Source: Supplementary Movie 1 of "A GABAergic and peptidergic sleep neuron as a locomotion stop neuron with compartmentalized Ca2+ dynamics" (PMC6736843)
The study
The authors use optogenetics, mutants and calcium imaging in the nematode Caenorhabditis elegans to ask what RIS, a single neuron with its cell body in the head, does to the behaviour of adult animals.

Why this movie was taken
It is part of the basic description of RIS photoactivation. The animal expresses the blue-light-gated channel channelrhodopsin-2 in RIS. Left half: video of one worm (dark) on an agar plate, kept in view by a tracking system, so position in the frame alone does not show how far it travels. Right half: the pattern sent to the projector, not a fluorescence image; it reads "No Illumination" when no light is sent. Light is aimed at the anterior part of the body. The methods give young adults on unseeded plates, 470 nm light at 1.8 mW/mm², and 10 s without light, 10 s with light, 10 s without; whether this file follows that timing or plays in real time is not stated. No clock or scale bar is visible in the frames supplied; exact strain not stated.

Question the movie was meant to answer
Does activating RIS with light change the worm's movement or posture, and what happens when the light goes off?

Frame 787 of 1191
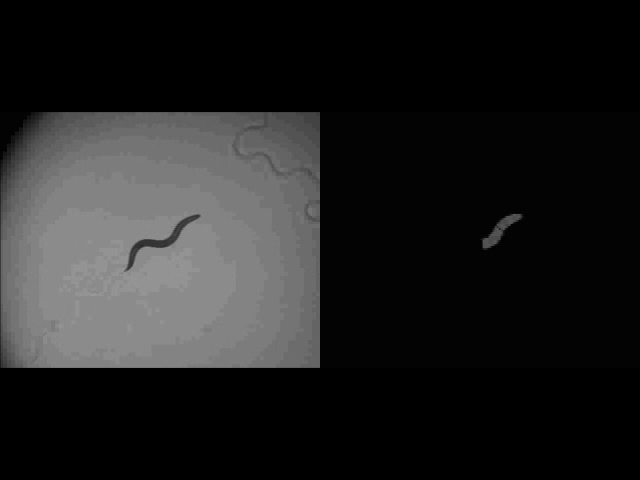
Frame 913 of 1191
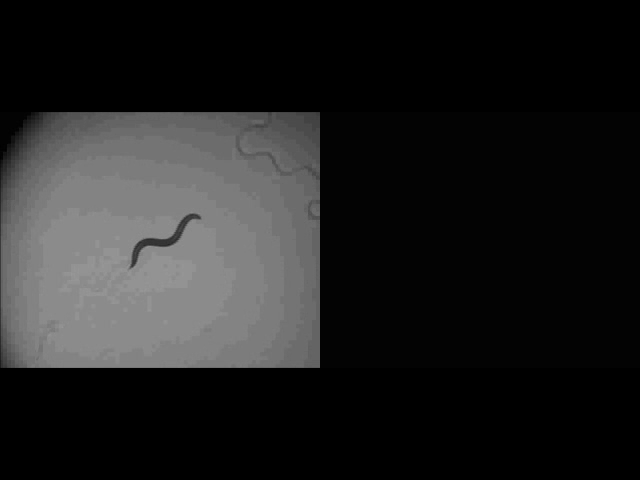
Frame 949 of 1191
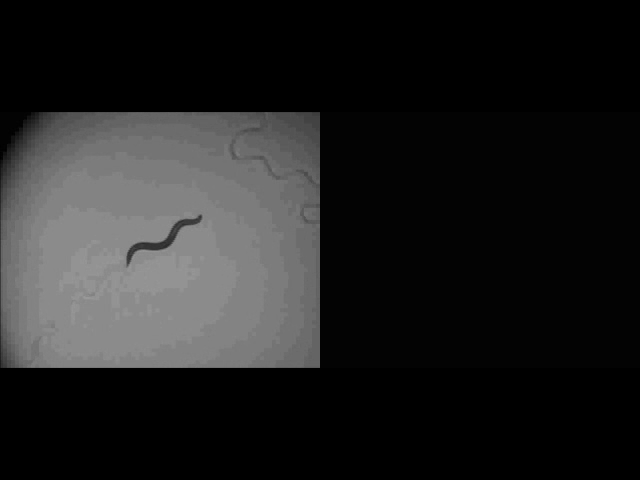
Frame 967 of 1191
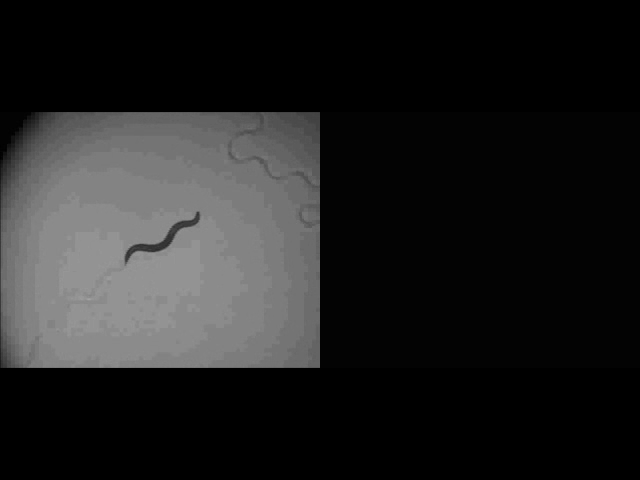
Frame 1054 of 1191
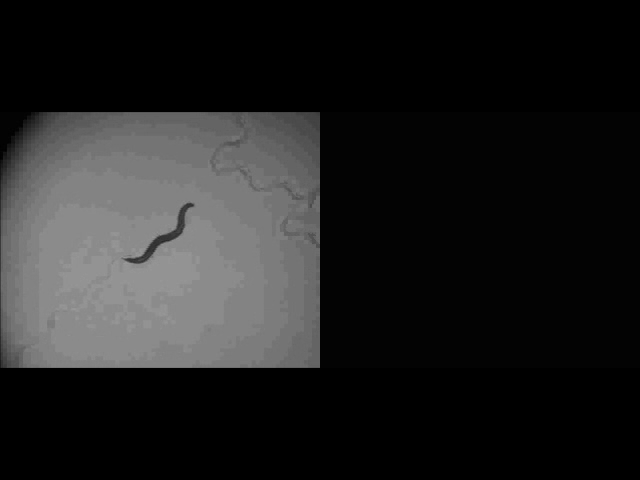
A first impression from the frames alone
Crawling seems to resume from the stored phase after a brief rewind. Seen: the last head bend before arrest is a hook to one side (573). After light-off the head first curls to that same side (851), kinks to the opposite side as the body backs up (879), and curls to the original side again (907-913). It then extends along that bend (935) and swings over (949). The heading is nearly unchanged. The sequence resembles stepping back toward the pre-hook posture and replaying the interrupted half-cycle. Inference: the held body bends may store the phase through proprioception, so that RIS pauses the rhythm without resetting it. The notes report the individual movements but not this replay.

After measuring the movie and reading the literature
Frozen worm backs up, then resumes its wave
In the one worm shown, when the light that froze it goes off, its trunk bends slide backward by about a sixth of a cycle, the head bend collapses and forms again, and forward crawling carries on from there; the same sequence is visible in a graph in the paper.

The claim rests on one pulse in one animal. The decisive test, arrest phase against resumption phase over many trials, cannot be run on this material, so nothing general about RIS follows.

A crawling worm is a travelling wave of bends. The first reader saw the worm, released from RIS-induced arrest, step back and repeat the half-cycle the light had interrupted. I measured body curvature in every stored frame from 211 onward.

The sequence is there. Light was on in frames 523-822. The wave ran on for about 60 frames, drew the head into a hook at 573, and stopped. After light-off the head curled slightly further to the hook side (851). The trunk bends then slid headward, almost to where they had been at frame 545, and slid back by 913. In phase this is a rewind of 0.14-0.17 cycle. Plate marks were still when the slide began, so the stage did not create it. The rewind fits the last approach better than any of 68 other forward windows.

Three results narrow the claim. The head does not rewind: an opposite bend forms at the tip, the held head bend is squeezed out by 893, and a new bend on the original side replaces it. The fit to the last approach is no closer than ordinary cycle-to-cycle matches. And the 'replay' fits earlier cycles better than the interrupted one. So the trunk wave was paused without a reset, but this is not a faithful replay.

No stored programme is needed. The paper reports that many animals reverse within seconds of light-off and suggests rebound. A worm that backs along its track runs its wave in reverse and must redo that part-cycle when it goes forward (established knowledge). The held trunk, with muscle calcium sustained, already carries the phase (inference). Proprioception was not tested. A preferred restart phase is not excluded, since only one phase was sampled and worm pauses favour two phases.

The paper already plots the sequence: Fig. 1c shows flat bands in the light, a headward step after light-off, and continuation. It may be the same animal, so I do not count it as a repeat. I found no comment on phase in the passages read. Movie 2 is a contrast; Movies 6-8 cannot test it.

In mice, 'pause-and-play' is shown in 39 of 40 and 37 of 40 trials. A worm version could be tested on the authors' existing tracks of 35-37 wild-type animals.

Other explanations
1. Proprioceptive memory of phase. For: proprioceptive switching fits worm phase-response data (PMC8560089). Against: nothing here or in the passages read manipulates proprioception during RIS arrest; sustained tone or passive shape explains it equally. Untested; about 0.15.
2. Fixed restart: the head always restarts with the same bend. For: the head band is re-formed rather than carried through; only one arrest phase was seen; worm pauses favour two phases (PMC2276863). Against: the trunk bands are carried through. Not excluded; about 0.2.
3. Ordinary brief reversal with a head swing, its match to the last approach being coincidence. For: the match is no closer than ordinary cycle-to-cycle matches. Against: 0 of 68 other windows fit the rewind better, and the trunk crossings return close to their approach positions. About 0.15.
4. Tracking or decoding artefact. Against: plate marks are fixed while the worm slides, and the change is far above the 0.02 rad frame noise. Below 0.03.
These overlap: 1 is about mechanism, 2 and 3 about generality.

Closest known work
PMC6736843 (source, opened): same sequence plotted in Fig. 1c; freeze and post-light reversals reported; no phase reading found.
PMC10471498 (opened): nearest paper outside the source. Mouse Chx10-PPN arrest is 'pause-and-play': the step cycle continues from the held posture in 39/40 (forelimb) and 37/40 (hindlimb) trials, at arbitrary phases. Same idea, properly tested; species differs, and the passages read describe no backward excursion.
PMC8560089 (opened): phase responses of the worm to 0.1 s muscle or motor-neuron inhibition, with a proprioceptive threshold model. Differs: brief paralysis that straightens the worm, not a 10 s held posture.
PMC2276863 (opened): crawling as a phase that advances, reverses or pauses at two preferred phases; no RIS.
PMC5780042 and PMC5780044 (abstracts only): local oscillators for crawling.
Left as new: only the measured size of the backward step and the phase reading, in one trial.

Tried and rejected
First skeleton script returned no output, replaced. Plate-mark tracking fails outside about 600-960 (false matches near y 32-35), so no travel distance is claimed. An exact replay is rejected: the head peaks at 6.6-6.8 against 7.9, and frames 905-960 fit earlier cycles better. My earlier statement that no band was lost is withdrawn for the head and kept for the trunk. The rewind estimate is lowered from 0.18 to 0.14-0.17 cycle. Movies 6-8 show only the front of the body. Movies 3 and 4 (immobilised) and 5 (workflow) were not opened.

